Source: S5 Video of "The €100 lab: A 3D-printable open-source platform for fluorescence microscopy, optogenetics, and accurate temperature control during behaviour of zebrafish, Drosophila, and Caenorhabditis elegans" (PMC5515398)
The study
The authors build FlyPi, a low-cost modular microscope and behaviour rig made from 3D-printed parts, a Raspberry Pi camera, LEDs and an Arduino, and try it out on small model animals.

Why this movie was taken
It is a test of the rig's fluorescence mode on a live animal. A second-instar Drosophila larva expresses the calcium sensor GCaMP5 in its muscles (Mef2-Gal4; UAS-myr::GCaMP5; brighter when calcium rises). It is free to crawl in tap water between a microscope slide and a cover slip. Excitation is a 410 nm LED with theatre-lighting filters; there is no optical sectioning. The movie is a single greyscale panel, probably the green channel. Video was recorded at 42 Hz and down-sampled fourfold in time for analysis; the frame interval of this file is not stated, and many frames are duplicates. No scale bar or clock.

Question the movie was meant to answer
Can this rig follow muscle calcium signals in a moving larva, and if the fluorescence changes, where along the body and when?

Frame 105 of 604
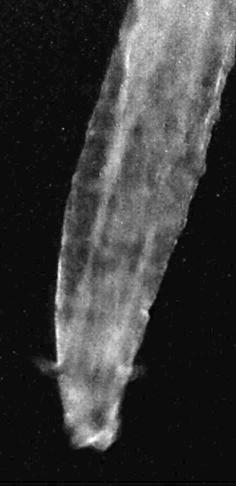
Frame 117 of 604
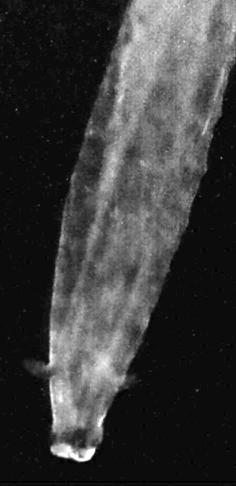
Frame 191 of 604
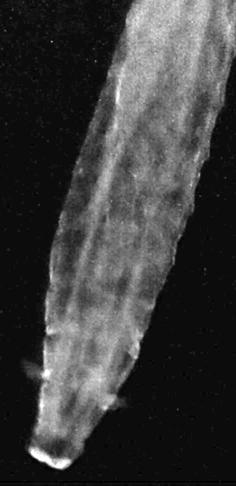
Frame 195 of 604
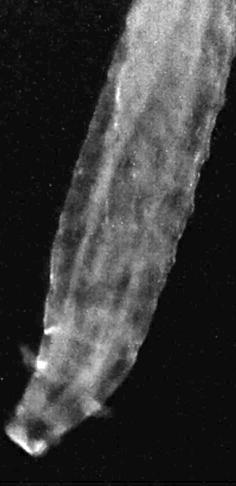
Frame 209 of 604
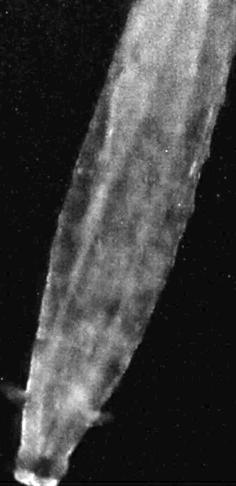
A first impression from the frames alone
The last crease to release seems to switch sides from stride to stride. The wave looks bilateral in mid-trunk, but its last visible crease at the front is one-sided. The side seems to alternate. In stride 1 (104) the remaining notch is on the flank opposite the later head bend. In stride 2 (195-207) it is on the bend flank, in stride 3 (293) on the opposite flank, and in stride 4 (379) on the bend flank again. In stride 5 (465) the last point is on the opposite flank, but the bend flank at that level has left the field. The front leans toward the late side clearly in strides 2 and 4 and slightly in stride 3. The notes describe each event separately and treat the two bends as a fixed one-sided habit. An alternating pattern would mean that left and right thoracic motor circuits take turns finishing the stride, a small side-to-side head scan locked to crawling. With only four fully comparable strides, this could be chance, so alternation is a hypothesis.

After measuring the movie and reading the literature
Larva's front bends left and right by turns
In one crawling fly larva, the last body fold to open at the end of each wave lay on the side towards which the front was bending in four of four comparable strides, and those sides ran right, left, right, left, which four strides alone cannot tell from chance.

What could not be tested comes first. There is one larva and four comparable strides; no other movie can repeat it, and nerve drive was not recorded.

A fly larva crawls by sending a band of muscle shortening from tail to head. The first reader noticed that the last fold to open at the front is on one side, and that the side seems to switch. That is there. At the first border behind the spiracles the last crease is on image right in stride 1, left in 2, right in 3 and left in 4. Stride 5 ends on the right with the left border out of view, so it is not counted. Brightness on the two flanks gives the same order in 4 of 4 strides, for all ten spot settings and with three baselines. The trunk further back does not alternate, though that timing measure is noisy.

Some measures were weaker. A background-normalised contrast failed in stride 4, threshold times gave no clean release order, and the right flank was already brighter early in strides 1 to 3. Spots were placed by hand, not blind.

The reader's account needs a change: strides 1 and 3 also bend. The front wall swings 10 degrees right, 13.5 left, 17.2 right and 7.7 left. In 4 of 4 strides the late crease is on the side towards which the front bends. The simplest reading is that the crease is the inner side of a small head swing. One-sided contraction of front segments is known to make such turns, but muscle drive here is inferred, and passive mechanics can also bend a larva. Crease brightness is not evidence of calcium, given 410 nm excitation and folded membrane (established knowledge).

Why the sides take turns is open. Four coin tosses alternate strictly one time in eight. The nearest paper opened, PMC5117870, describes continuous left-right swings of the front that also occur while crawling, but finds them independent of the crawling rhythm. Another reports that bending is held back for most of each stride; such gating of an alternating swing could give this pattern. What is left as new is only that the side flipped with each stride in four strides of one larva. A true lock is possible but unlikely on this evidence.

The source paper does not report it: Fig 3K and 3L combine both flanks, 3M is not compared by side, and S1 Fig is a software screen.

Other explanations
Why the sides alternated (these three sum to about 0.95): 
1. Independent side each stride, alternation by luck: about 0.4. For: P = 1/8, one larva. Against: lateral oscillation of the larval front is known to alternate. 
2. Free-running left-right oscillator that happened to fall in step: about 0.4. For: turning about 0.3 Hz, reported decoupled from about 1.1 Hz peristalsis (PMC5117870). Against: swings all came late in the stride, though gating could do that. 
3. Oscillator locked one swing per stride: about 0.15. For: 4/4. Against: published rhythms are not multiples of each other. 
How the bend arises: 
4. Passive mechanics (elastic rebound or buckling) with symmetric drive: not excluded; a model bends with only symmetric tension (PMC6636753). 
5. Contact with slide or cover slip: may shape single bends; untested. 
Is it real: 
6. Optical artefact from oblique light, roll or focus: below 0.05; a fixed bias cannot flip sides, and wall shape flips with brightness. 
7. Late one-sided release without bending: not favoured; 0 of 4 late creases came without a bend to the same side. Whether bend causes crease or crease causes bend is not separated.

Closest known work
Nearest: PMC5117870 (opened, passages): continuous alternating left-right swings of the front, also while crawling; same in kind; differs: rhythm decoupled from peristalsis, no muscle creases. Left as new: only that swing side flipped with each stride in 4/4 strides of one larva, with a matching crease. 
PMC13480992 (opened, passages): bending phasically coupled to the stride; a stride-by-stride side order was not seen in the passages read. 
PMC3156121 (opened, passages): left/right segment lengths in fluorescent-muscle larvae; head sweeps over 40 deg begin after the previous wave ends; here swings are smaller and overlap the wave's arrival. 
PMC4446794 (opened, passages): unilateral T2-A2 contraction in turns; no stride order seen. 
PMC6636753 (opened, passages): mechanical model, bending about half the axial frequency without exact resonance. 
PMC3616270, PMC4637366 (not opened; abstracts): bilateral waves; fictive patterns.

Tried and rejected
Background-normalised crease contrast: ambiguous in stride 4; replaced by absolute brightness, checked with three baselines. Threshold on/off times at B1: unstable left baseline (SD up to 15), no clean release order. Left-wall bend: confounded by trunk curvature and field edge. Midline at fixed rows: mixes travel with bending. Bend onset order: threshold onsets 85, 191, 279, 353 are too soft (stride 4 starts at the window edge), so bend-first or crease-first is undecided. S9 Video: unsuitable. B1 as T2/T3 or T3/A1: not settled. ROIs were anchored by hand and not blind.

